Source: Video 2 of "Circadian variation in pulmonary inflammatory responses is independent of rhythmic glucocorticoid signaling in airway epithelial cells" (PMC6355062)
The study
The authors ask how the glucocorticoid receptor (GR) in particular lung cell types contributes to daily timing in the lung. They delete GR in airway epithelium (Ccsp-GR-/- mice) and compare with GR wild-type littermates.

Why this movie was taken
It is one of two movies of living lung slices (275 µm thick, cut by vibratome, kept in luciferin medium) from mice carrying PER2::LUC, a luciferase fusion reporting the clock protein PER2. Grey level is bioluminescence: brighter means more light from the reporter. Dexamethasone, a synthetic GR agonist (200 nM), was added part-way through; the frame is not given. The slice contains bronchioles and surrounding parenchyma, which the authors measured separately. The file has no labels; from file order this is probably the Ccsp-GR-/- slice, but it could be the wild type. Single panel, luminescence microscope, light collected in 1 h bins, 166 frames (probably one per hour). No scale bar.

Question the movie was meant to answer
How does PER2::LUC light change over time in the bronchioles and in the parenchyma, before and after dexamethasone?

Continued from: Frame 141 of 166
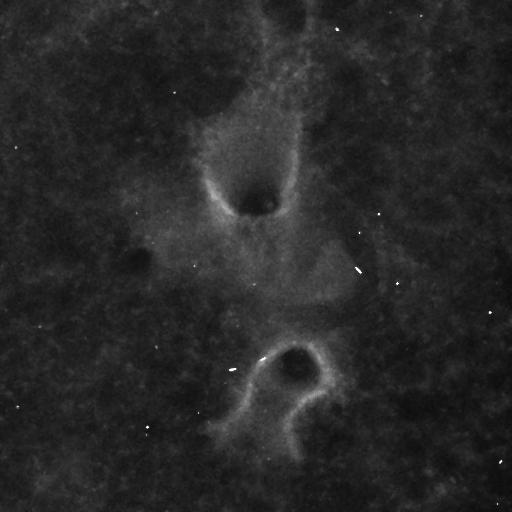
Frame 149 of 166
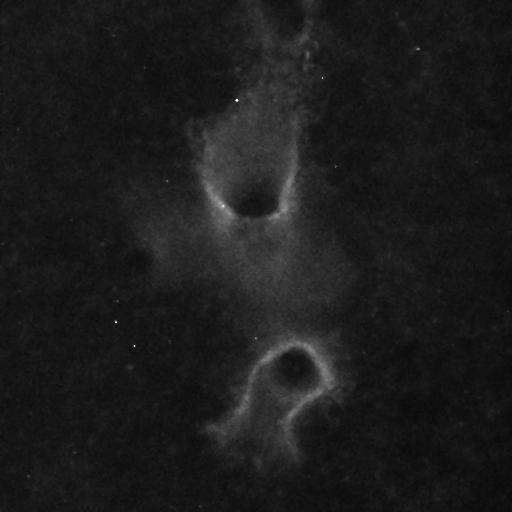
Parenchymal cells go through their second shared PER2::LUC decline, with degradation overtaking synthesis across the alveolar tissue. Their soft grains keep fading until little texture remains and light reaches a trough at about frame 149. This low comes about a day after the last, further supporting clocks brought into phase by dexamethasone over a single GR-driven pulse. PER–CRY complexes are probably again repressing CLOCK–BMAL1 in many cells at once.

The bronchiolar epithelium follows with a delay and a much smaller swing. Light in the rims and the lower bronchiole's arch eases, partly because overlying parenchyma is dimming. Set against neighbouring tissue, the rims hold a broad, damped crest between about frames 141 and 147 and have only begun to fall at 149. That crest is again close to a day after the last one, so epithelium probably lacking GR remains roughly a quarter-cycle behind the parenchyma.

The deeper glow separates in the same way. The triangular patch merges into its surroundings by frame 148, while light just below the upper lumen fades less, suggesting GR-competent tissue beside deeper airway epithelium. Focus may blur the patch's edge, but the rims stay sharp.

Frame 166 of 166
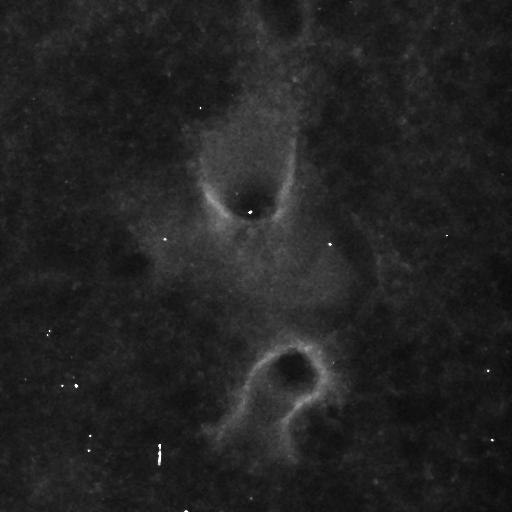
Parenchymal cells climb into a third shared PER2::LUC crest, so the rhythm that appeared after the frame 102 jump is sustained. Alveolar light is still low at frame 152, returns by 155, is strongest around 160–163 and eases slightly by 166, about a day after the previous crest. The swing is now less than half that of the last cycle, so the cells are probably drifting apart again. CLOCK–BMAL1 and PER–CRY feedback is probably carrying on the timing set by dexamethasone-bound GR. The triangular patch returns and eases with it, again behaving like GR-competent tissue.

The bronchiolar epithelium reaches its own shallow low later, near frames 152–155 in the rims as seen and 154–158 against neighbouring tissue, then recovers weakly and is still level or rising in places at 166. Damping, stray parenchymal light and softer focus over the arch make this last phase the least certain.

Overall, the airway cycled from the start and largely kept its timing through the jump, though its next crest was higher. The parenchyma began in step with the airway, lost its shared rhythm within about four cycles, and became strongly coherent again only after the jump, running several hours ahead. This fits loss of GR in club cells, but genotype and drug timing remain inferred, and a wild-type slice is needed for comparison.

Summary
Lung cells keep time through feedback: CLOCK–BMAL1 drives *Per2*, PER2 accumulates and, with CRY, represses it, and PER2 breakdown releases the brake. After a steep initial loss of light, compatible with PER2 breakdown plus some luciferase settling, the bronchiolar epithelium cycled on its own. PER2::LUC troughed near frames 10–12, 34–36, 58–59 and 81–83 and crested near 21–23, 45–46, 70–71 and 94–96, about 24 h apart if frames are hourly. Parenchyma cycled in step with it but with a much smaller swing, which faded to almost nothing by the fourth cycle while average light held steady, as expected if cells drifted out of phase. At frame 102 the whole slice jumped, probably when dexamethasone was added. Parenchymal light rose from 104, crested near 111–113, 135–137 and 160–163, and sank at 124–126 and 149–150 well below its earlier steady level. The rims crested near 114–116 and 138–140, or 117–119 and 141–147 once light from neighbouring tissue is allowed for, so the epithelium followed the parenchyma by several hours.

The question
The movie answers this partly. Before the jump, bronchioles cycle strongly each day with damping, and parenchyma cycles weakly in the same phase until its rhythm fades (frames 10–101). Afterward, parenchyma brightens within two to three hours and then cycles about daily with a large swing. Bronchioles brighten later and relatively less, and their crests stay close to the schedule set before the jump (frames 102–166). This fits GR resetting parenchymal clocks while airway epithelium lacks GR. In the paper's other slice, airway and parenchyma crest within about two frames of each other after a comparable disturbance (its frames 157–160, 181–182 and 204–205), which would fit an airway that responds, but its genotype is also inferred and its abrupt rise suggests luciferin was replaced too. Three parenchymal crests make a single drug-driven pulse unlikely. The airway crest after the jump was higher than the one before, so some airway response, incomplete deletion, or light from underlying GR-competent tissue is not excluded. Medium exchange alone shifts clocks in other explants (PMC3479129), so a vehicle control is needed, along with confirmed genotype and drug time.

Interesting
First, epithelium and parenchyma start in phase and after the jump run about 5–7 h apart, roughly a quarter-cycle, for two days although they touch. Local signals between them are probably too weak to align clocks quickly. I am moderately confident: the lag is 2–4 h in raw rim light and grows as more parenchymal light is subtracted. Optical sectioning, or co-culture of the two tissues set to different phases, would test this.

Second, parenchymal troughs after the jump fall below the earlier steady level. That points to alignment of cells that were already cycling or expressing PER2 out of step, more than to simple induction. Confidence is moderate; single-cell traces across the jump would test it, as desynchrony explains population damping in fibroblasts (PMC3315561).

Third, the triangular patch in the deeper glow follows parenchyma after the jump with an even larger swing (frames 102–166). It may contain smooth muscle, fibroblasts or vessel wall that keep GR. Confidence is moderate to low because focus changes and overlying tissue contribute; staining the fixed slice for GR, CCSP and smooth-muscle actin would identify it. The patch beside the small dark space turned one to three frames before the upper lumen's rims in each cycle from the second trough, so airway regions may also hold slightly different phases; drift-corrected phase maps would test that.

